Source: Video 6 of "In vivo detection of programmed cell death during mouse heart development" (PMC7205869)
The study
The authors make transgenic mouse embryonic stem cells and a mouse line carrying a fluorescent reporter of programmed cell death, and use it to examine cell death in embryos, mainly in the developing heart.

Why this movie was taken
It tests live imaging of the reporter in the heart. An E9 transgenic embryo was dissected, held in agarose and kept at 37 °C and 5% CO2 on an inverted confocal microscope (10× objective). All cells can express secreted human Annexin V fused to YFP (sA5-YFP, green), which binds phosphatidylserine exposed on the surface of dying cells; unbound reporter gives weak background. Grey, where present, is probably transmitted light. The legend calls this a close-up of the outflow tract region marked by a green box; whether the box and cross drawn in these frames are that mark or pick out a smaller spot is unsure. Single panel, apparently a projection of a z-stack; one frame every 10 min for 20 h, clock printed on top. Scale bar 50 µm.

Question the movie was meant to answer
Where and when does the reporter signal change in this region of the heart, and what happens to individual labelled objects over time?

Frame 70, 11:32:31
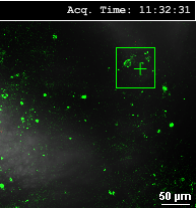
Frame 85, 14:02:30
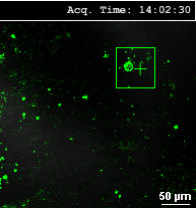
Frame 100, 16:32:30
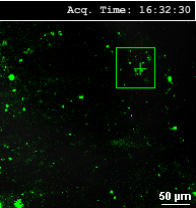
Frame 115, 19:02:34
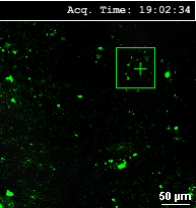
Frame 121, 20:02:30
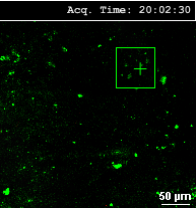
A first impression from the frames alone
Local drift changes direction at about 15 h, when several apparent death events also cluster. Seen: between 14:52 and 15:22 two bodies over the formerly bright tissue jump together by roughly 10-15 µm toward the field margin. The lower-edge pair, drifting one way since about 9 h, starts back at about the same time. The large cluster reaches its furthest point and then turns back. The long-lived bodies in the cleft and on the far side hardly move, and the second boxed ring moves the other way, so this is not a stage shift. The lobed mass brightens, the lost cluster label returns and the second ring begins to loosen in the same hour. Inference: a mechanical event, such as tissue relaxation, collapse, a beating change or a twist, may have moved material in depth. It would then explain part of what the notes read as separate deaths and clearances.

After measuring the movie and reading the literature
Embryo tissue slips while dying cells are filmed
About 15 hours into filming one mouse embryo, tissue to the left of the heart shifted suddenly by up to about 30 micrometres while the heart itself barely moved; the motion is real but its cause was not tested, and it does not account for most of the slower brightening and fading of dying cells nearby.

The tests that would settle the cause, a z-stack, a fixed mark in the same frame and a view of beating, cannot be run on a published projection. What follows is one event in one embryo.

The motion the reader saw is real. In the close-up, 14 of 14 bodies followed on the left move left between frames 89 and 94, and 8 of 14 move at least 5 µm both left and up. The close-up is an exact crop of Video 5, which shows the wider pattern. In the single interval 15:12-15:22 all 5 upper-left tiles make the largest step in their own record, four of them 7.5-17.7 µm, and two tiles at the lower left, outside the heart, step about 16-17 µm; 11 heart tiles and 10 right or outflow tiles move 4 µm or less. Transmitted light shows the step too. A stage shift is therefore excluded and a rigid move fits badly. The ring in the box drifts the opposite way. Not all of the reader's list holds as tightly: the lower pair had stopped about 1.5 h earlier, the large cluster's identity is unsure, and another shared turn comes near frame 111.

The cause is inferred. Embryos lay in holes in agarose, and in Video 3 another embryo jumps by about 11-19 µm while its mesh stays still. Those jumps were near-uniform and that embryo was starved, so they show that slips happen in these preparations, not that this is one. A mounting slip is the plainest choice at about even odds; a developmental release is not excluded.

The reader's further step, that the event explains the deaths and clearances, finds little support. None of 3 label changes is completed within the step. The cluster starts to brighten before it and takes over 2.5 h; the ring fades 40-60 min after it; only the lobed mass surges with it, and that mass grows for about 50 min from a small body already present. Spot turnover in the slipping region does rise at the step, which leaves room for movement in depth.

The paper reads disappearance in the box as possible phagocytosis. Supplementary Fig. 7, the only figure of this recording, has stills on either side of the slip and does not mark it. The nearest paper opened describes collective relocation with cell death in the hindbrain and guards against drift and projection. What remains is a caution for reading this movie's left side around 15 h.

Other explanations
1. Stage or registration shift, splice or tracking error: against it, 21 of 21 heart and right tiles move 4 µm or less in the same frames and transmitted light steps as well. <3%.
2. Focus change alone: does not give coherent sideways motion; a depth part cannot be measured. About 5%.
3. Developmental or death-linked release of tissue: graded field and ring drifting the other way fit; no repeat, no perturbation. About 15%.
4. Beating change: heart tiles show no notable step (best rank 1 of 120 at only 2.5 µm in one tile); beating cannot be seen at 10-min sampling. About 5%.
5. Mechanical slip or relaxation, mounting or not: about 80% overall with some overlap with 3.
6. For the label changes, independent death and clearance by chance near the step: about 70% for ring and cluster, about 50% for the lobed mass.

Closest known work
PMC6069860 (opened, passages) is nearest: cells around the closing hindbrain neuropore gather, then relocate 'as if released', caspase-dependent; drift removed with StackReg and 4D data used 'to avoid the artifact of z-projection'. Same: collective relocation with cell death in a cultured mouse embryo. Different: hindbrain, more than one embryo, inhibitor test, movement over hours.
PMC5018081 (opened, passages): subtracts spatially uneven tissue and bulk movement in cultured kidney. Same caution; no sudden slip, no death label.
PMC7205869 (source; Results and passages read): same recording, slip not described.
PMC7576353 (abstract only): sample drift as an obstacle in agarose-mounted explants.
Left as new: only the record of this one step in this one published movie, and that a box drawn in fixed image coordinates was read without it.

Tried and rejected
First tracker (3.5 px link limit) lost left bodies at the jump, 12 tracks left; replaced. Some followed 'bodies' were box or cross pixels and were dropped. First speed ranking gave a NaN median; redone. In a check the script's 'heart' group wrongly held two lower-left tiles outside the heart; I count them apart. The fixed ring window of a check loses the ring as it moves, so the wide window of a check is used. My unfiled first draft misquoted the cluster values at frames 90-92 as near zero; they are 233 and 458, so the rise starts before the step. Spot turnover as a depth test is only suggestive. Video 4 tiles are dominated by noise and a blank last frame: no claim.

